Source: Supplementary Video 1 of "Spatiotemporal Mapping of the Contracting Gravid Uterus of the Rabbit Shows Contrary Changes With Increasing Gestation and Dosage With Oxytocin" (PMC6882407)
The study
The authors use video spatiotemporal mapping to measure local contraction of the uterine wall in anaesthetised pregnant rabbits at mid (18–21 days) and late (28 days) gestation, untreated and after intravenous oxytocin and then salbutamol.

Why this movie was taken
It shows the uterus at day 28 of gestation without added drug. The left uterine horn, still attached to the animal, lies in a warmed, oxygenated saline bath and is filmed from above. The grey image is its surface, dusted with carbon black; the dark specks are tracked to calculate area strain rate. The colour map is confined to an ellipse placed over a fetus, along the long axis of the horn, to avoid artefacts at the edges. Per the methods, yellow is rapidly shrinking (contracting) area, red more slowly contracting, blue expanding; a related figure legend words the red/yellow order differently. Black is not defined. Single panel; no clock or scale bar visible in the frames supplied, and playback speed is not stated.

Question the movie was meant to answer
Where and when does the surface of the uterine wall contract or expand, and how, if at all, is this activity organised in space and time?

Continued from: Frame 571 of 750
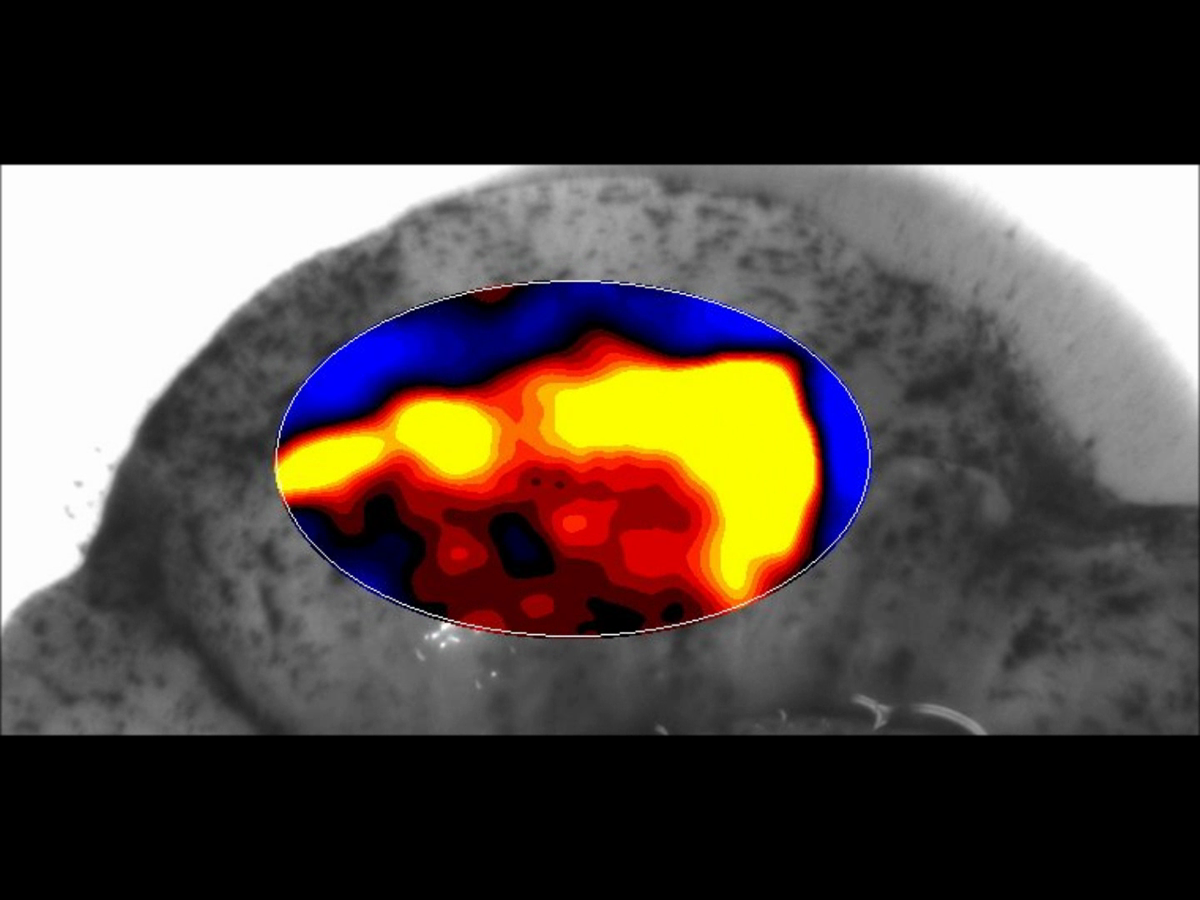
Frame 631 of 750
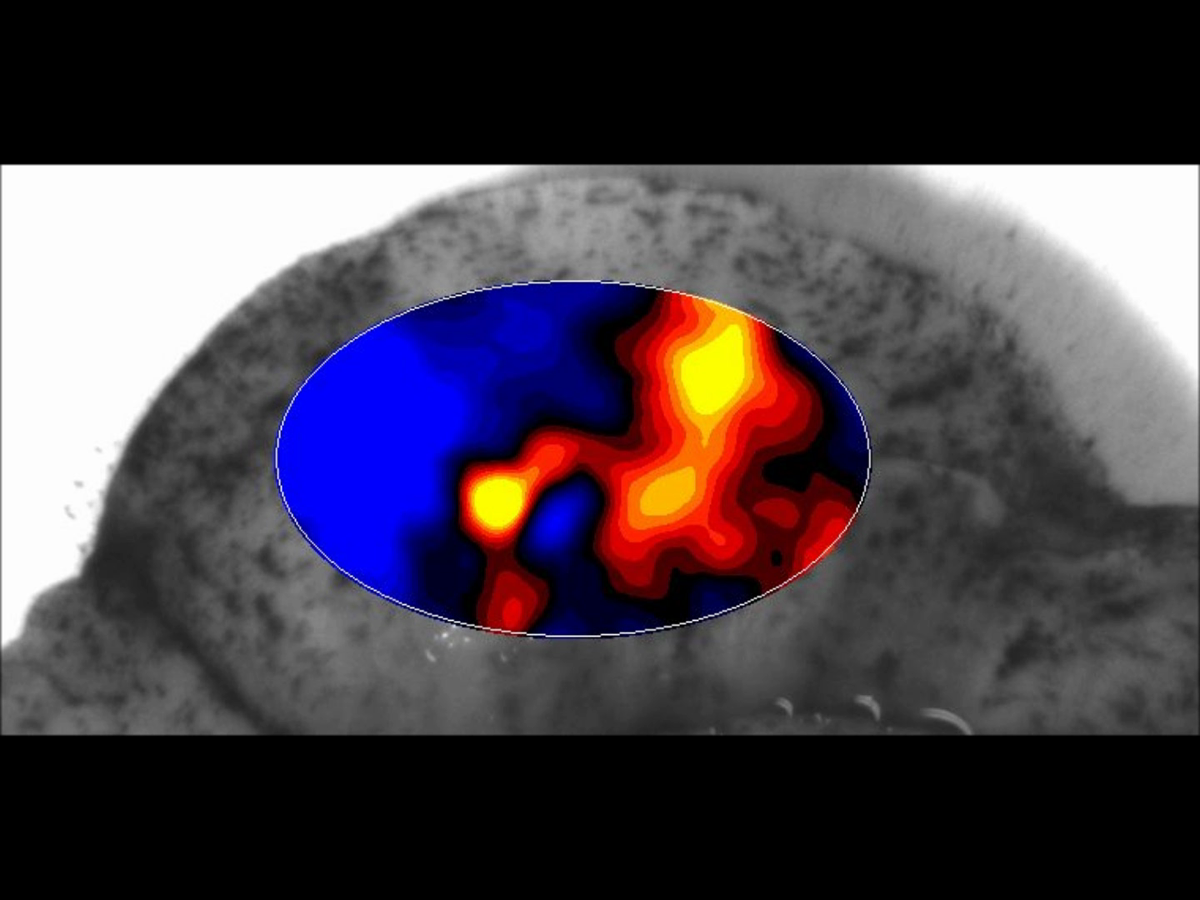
The muscle in the far half gathers into one broad block contracting across the whole mapped width, then quickly lets go. The late patch's contraction absorbs the older core and fills in toward the edge opposite the glare, replacing the expansion there, until over a third of the mapped wall is shortening fast. This probably reflects well-coupled recruitment around the horn through circular bundles, though wall outside the map and the hidden face cannot be judged. The glare-side end meanwhile loses its contraction and expands strongly, so the ends' shared activity was again brief; relaxation and stretch by the block could both contribute.

Once formed, the block holds its place rather than travelling on. It weakens first at the glare-side edge, then rapidly breaks into separate patches, probably as calcium falls at different rates among bundles; only these remain now. The far tip never shortens strongly: its expansion merely subsides, giving way to slight shortening near the glare-side edge. A compact interior spot outlasts its surroundings, but its squarish start and paired expansion leave mistracking possible.

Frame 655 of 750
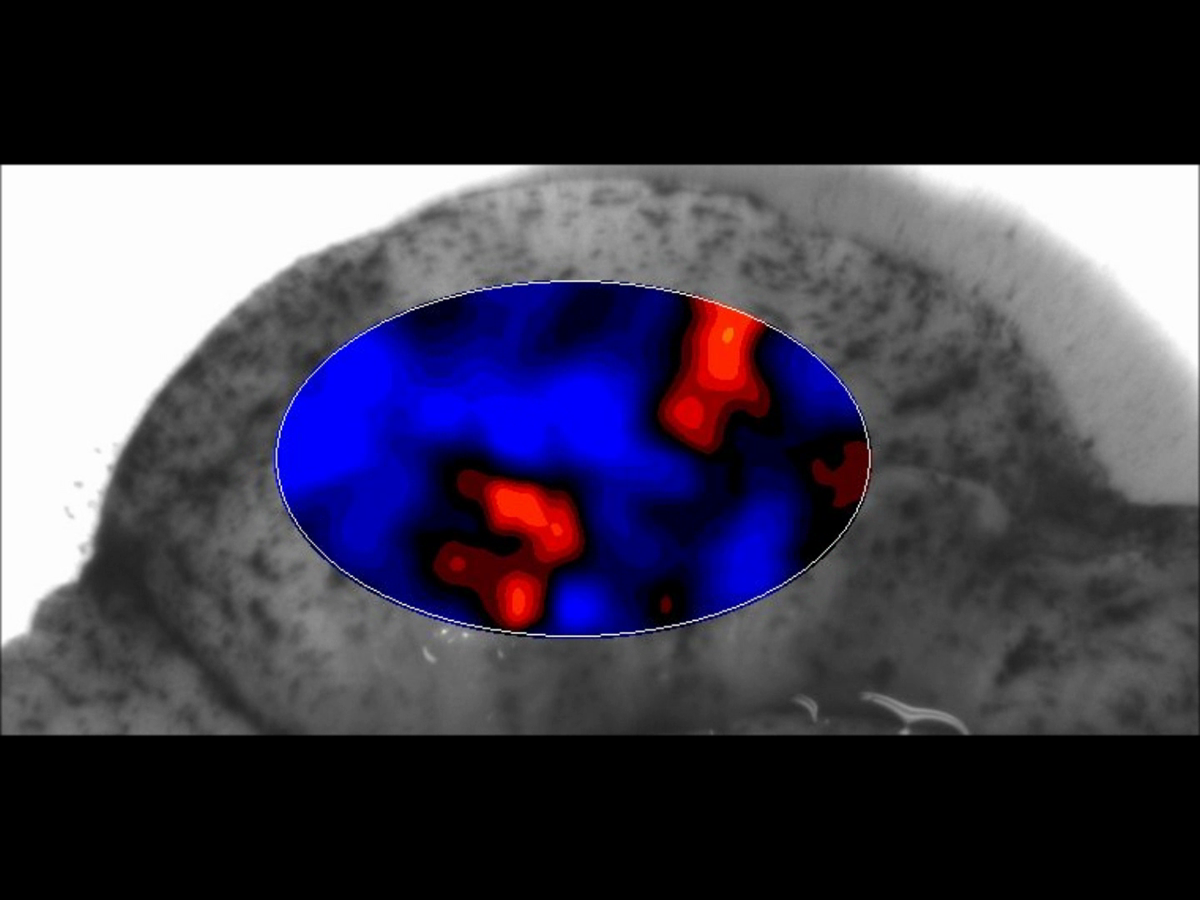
The far-half block finishes letting go, and its relaxation moves around the horn. Shortening narrows to a strip across the horn. The strip's glare-side portion then disappears rather quickly, leaving a weakening remnant at the opposite edge. That edge was also the last to be recruited, so bundles probably relax in roughly the order they fired, as calcium is cleared. Strain rate reports movement, not force, so some muscle that stopped shortening may still hold tension. Slight shortening at the far tip strengthens along its margin, then fades, too weak to show the contraction travelling on.

The interior spot separates from the block, weakens and joins shortening at the glare-side edge. Its paired expansion disappears and its square form is lost while contraction persists, which makes mistracking a poorer explanation than I suggested.

Strong expansion eases at the glare-side end and builds in the middle, between the remaining contractions. Relaxation or stretch from both sides could explain this, and activity is again reduced to separate patches.

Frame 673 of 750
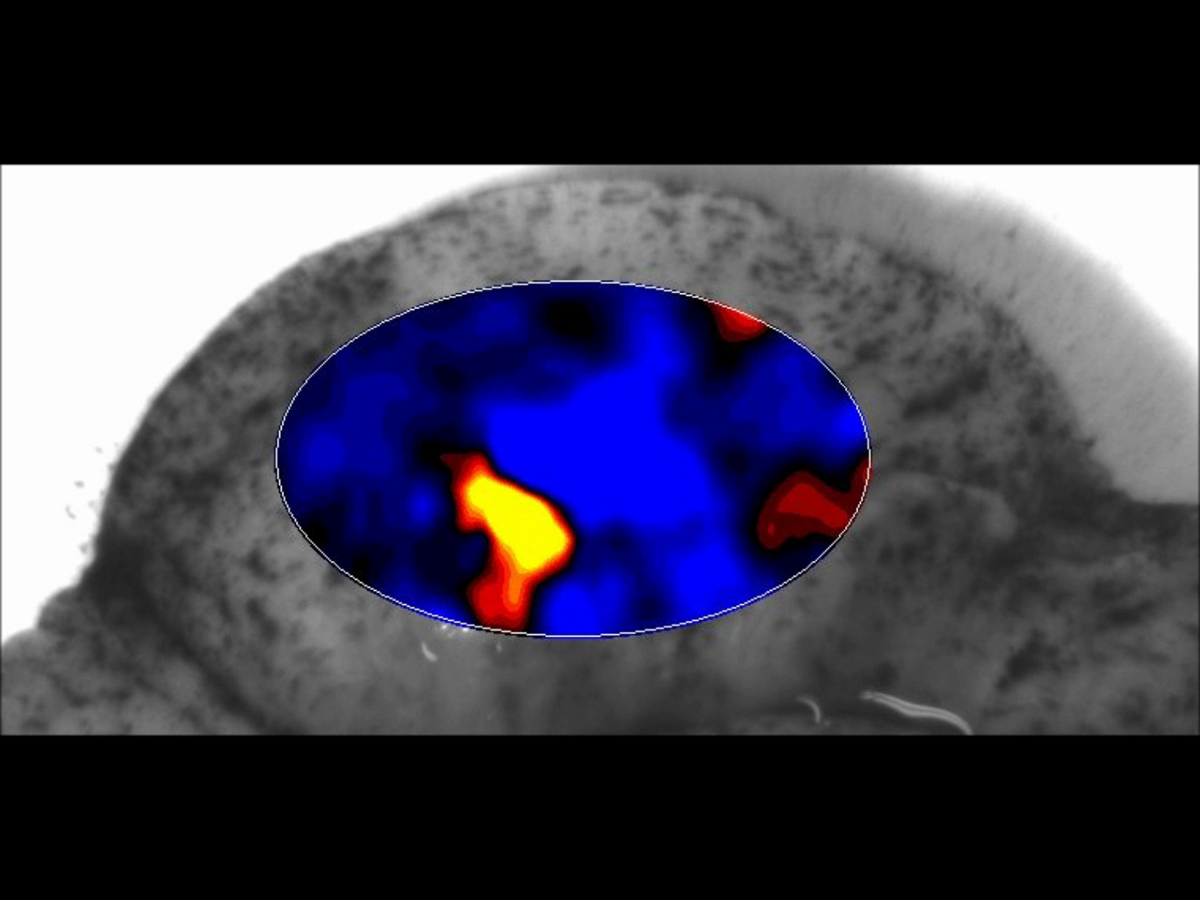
Muscle in the interior starts a new bout of contraction while the rest of the block finishes relaxing. The surviving spot accelerates to fast shortening, lengthens into an oblique patch, then thickens and joins more firmly to the contraction at the glare-side edge. This renewed rise means the spot was not simply the slowest part of the block to relax, as I had implied. Fresh calcium entry and recruitment of neighbouring bundles probably drive it, in roughly the region of the earlier oblique streak, so this wall may fire repeatedly.

Beside it, strong expansion fills the middle and reaches toward the glare-side edge, as expected if shortening muscle stretches relaxing neighbours. The sharp border between them again leaves some mistracking possible.

The remnant opposite the glare weakens and retreats to its edge. At the far tip, weak shortening returns and extends slightly inward, but expanding wall separates it from the interior contraction. The glare-side end still expands, though more slowly than before, so the interior bout stays local.

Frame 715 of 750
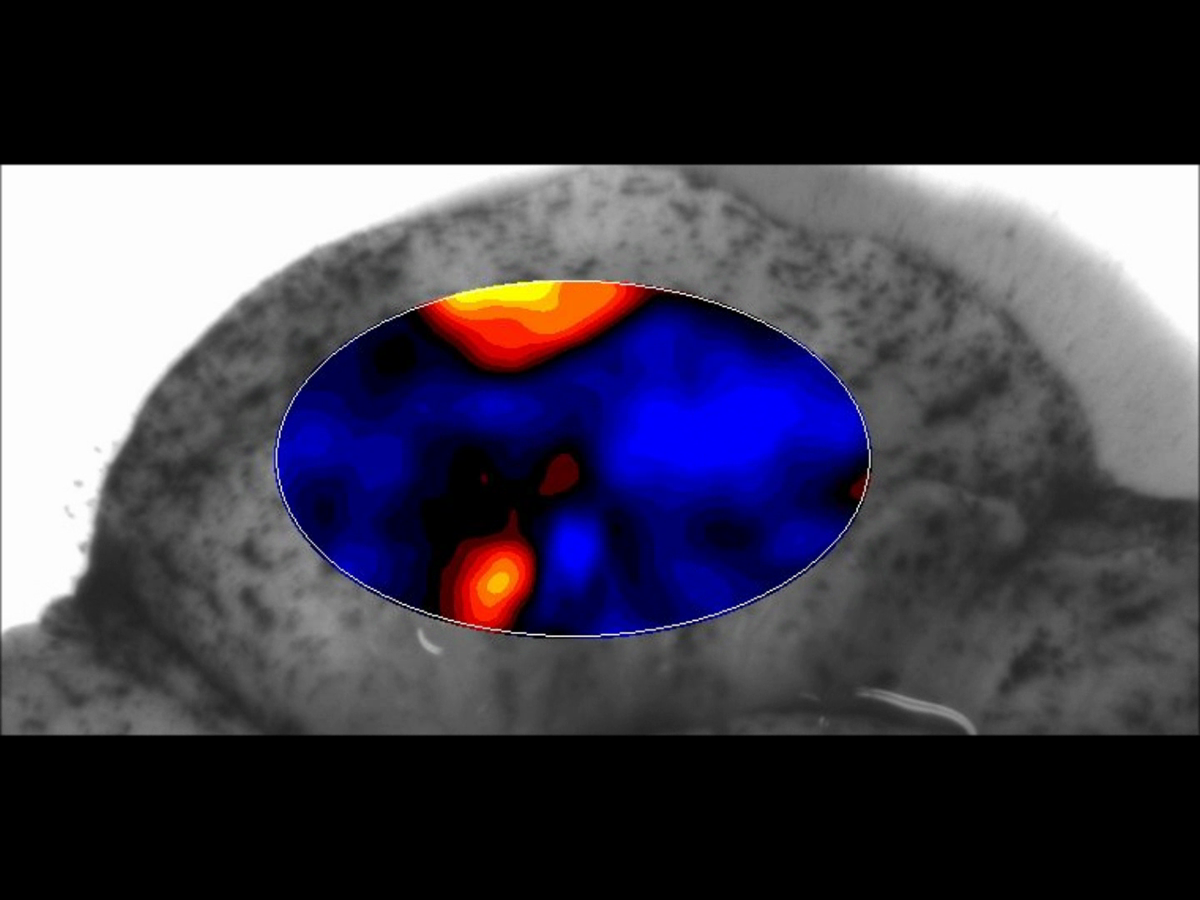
Muscle along the edge opposite the glare starts a new bout of contraction while the interior bout dies down. As the old remnant on that edge disappears, weak shortening arises farther along, nearer the middle. It strengthens, dips briefly, then gathers along the margin into a fast-shortening strip. Because non-contracting wall separates it from the remnant, local firing or entry from beyond the ellipse seems more likely than slow spread, though fast conduction is possible.

The interior contraction first extends to the glare-side edge, then splits into inner and outer peaks. After a partial rebound, the inner peak collapses, leaving a weaker patch near that edge, probably because bundles relax at different times. Shortening at opposite edges argues against simple horn rolling, but no contraction visibly crosses between them; a link around the hidden face cannot be excluded.

Strong expansion in the middle shrinks and shifts toward the far half as the interior bout weakens, consistent with easing stretch. The far tip's contraction nearly vanishes, so activity remains regional.

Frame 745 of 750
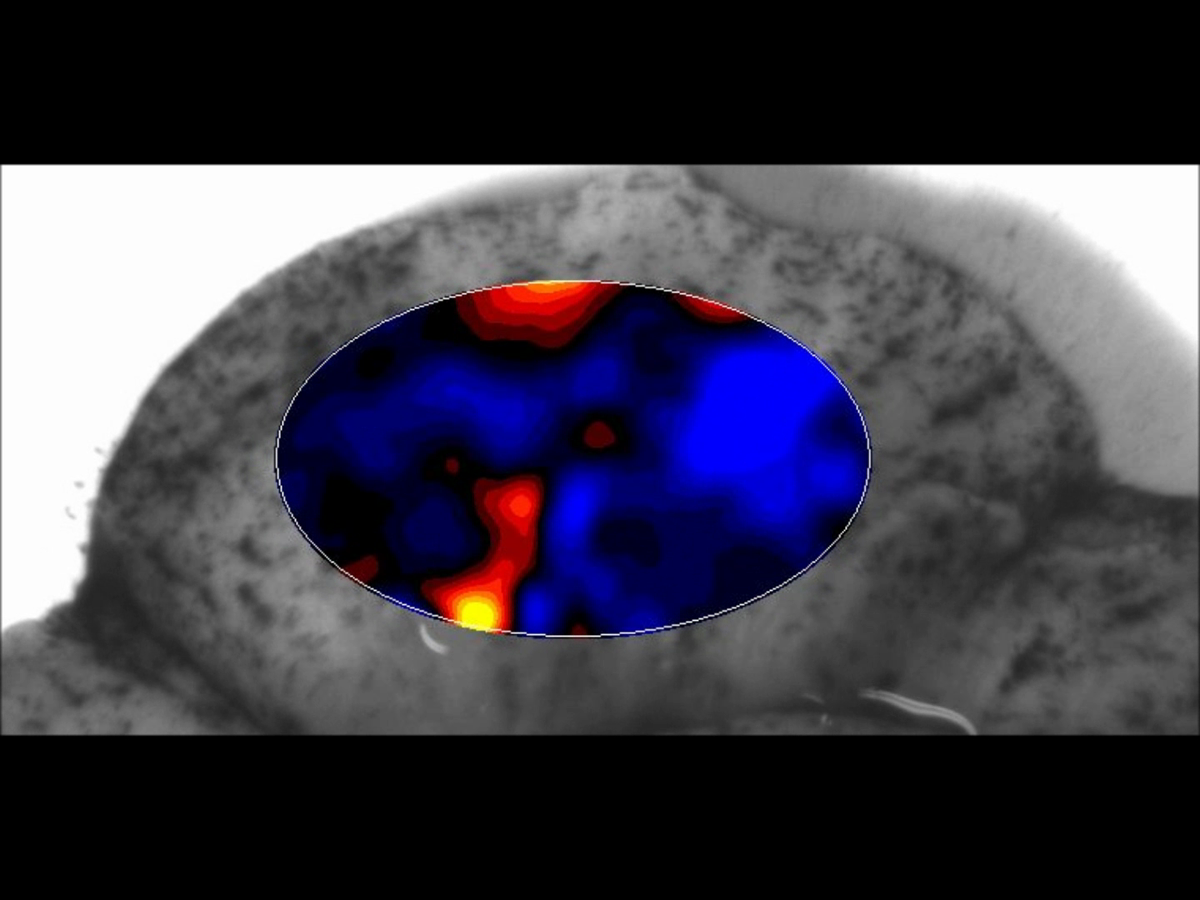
The two contractions on opposite edges stay separate. The strip opposite the glare keeps shortening fast while its peak shifts slightly along the horn toward the far half, then weakens abruptly, probably as calcium falls in its bundles. A weak patch arises farther along that edge and persists. Non-contracting wall separates it from the strip, so fast conduction or separate local firing could explain it.

On the glare side, the interior bout had not simply died down, as I wrote: weak shortening reaches inward again, branches, breaks up and regroups before a fast spot flares at the edge. Poorly synchronised bundles could produce this, but the rapid rearrangement, compact paired expansion and nearby glare leave tracking error possible.

Strong expansion persists in the far half, shifted toward its end, through relaxation or stretch. Over the whole movie, this undrugged muscle sometimes recruits widely and sends short-range waves, but regions usually start and stop separately; no strong front is seen crossing the full mapped length.

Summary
Myometrial cells are known from other work to fire spontaneously, admit calcium and excite neighbours through gap junctions (PMC13134432). Here, undrugged near-term muscle contracts in shifting regions; times are frame numbers because playback speed is unknown, and the map refreshes only every sixth frame. Most of the wall first expands around small contracting patches (1). Both ends then shorten together (115), before a band moves inward from the glare-side end (157) and dies near the middle, with expansion behind it (241). A long-edge bout starts almost at once along much of that edge, drifts toward the far end and reverses (253–331). The glare-side end restarts (367), and recruitment widens until about three quarters of the mapped wall shortens, unevenly (427). The middle then expands while contraction travels around the far tip (475). A new long-edge bout (505) moves deeper (553), and a second site near the far tip helps form a band along most of the horn (571). A far-half block forms (about 595) and breaks up (613–655), leaving separate patches (673–745). Relaxation, probably as calcium is cleared, and stretch by neighbours could both produce expansion.

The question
The movie answers partly. Contraction can involve the ends, long edges or interior, often beside expanding wall. Organisation is regional and changeable: isolated patches (1, 745), short travelling bands (121–205, 427–500), opposite-phase ends (169–192, 349–408, 577–642) and broad recruitment (427, 571–595). Contractions spread both along and across the horn. No fixed pacemaker or strong front crossing the full mapped length is evident; the largest connected fast contraction spans about two thirds of it (577). Frame 571 shows near-lengthwise activity, but 553–571 shows it joining from separate sites. This absence is informative, because the same mapping after oxytocin shows nearly all of the mapped wall contracting fast at once. Starts at many sites and in many directions also fit electrical recordings from uteri of other species (PMC13134432). Entry from outside the ellipse, the hidden face, horn rolling, local mistracking and corruption at about 319–360 limit the answer; unknown timing prevents speed or frequency measurements.

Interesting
1. An oblique interior region contracts repeatedly (361–475, 661–715). It may be unusually excitable or lie near a structural feature, such as a placental site; in rats, bursts often start at placental sites (PMC6046083), though other evidence disputes a pacemaker there (PMC13134432). Confidence is low, because the suspect square-edged pair (85–157) arose in roughly the same place, so poor tracking there could recur. Longer recordings with surface electrodes, then mapping of placenta and fibre direction, would test this.

2. Overall shortening waxes and wanes, peaking near 151, 301, 427 and 577, at unequal heights and from different sites, then lapses. A slow change in excitability or coupling might gate how far activity spreads. The rises are clear, but four peaks, 126–150 frames apart and without a comparable one by 745, cannot establish a rhythm. Hours of recording, with calcium imaging of isolated strips and a gap-junction blocker, could test it.

3. Strong expansion often borders strong contraction, and formerly expanding wall may contract later (475–505). Stretch may both absorb shortening and help trigger firing. The pairing is fairly secure, but the triggering is speculative. Small controlled stretches during electrical recording, with and without mechanosensitive-channel blockers, could separate stretch from relaxation.

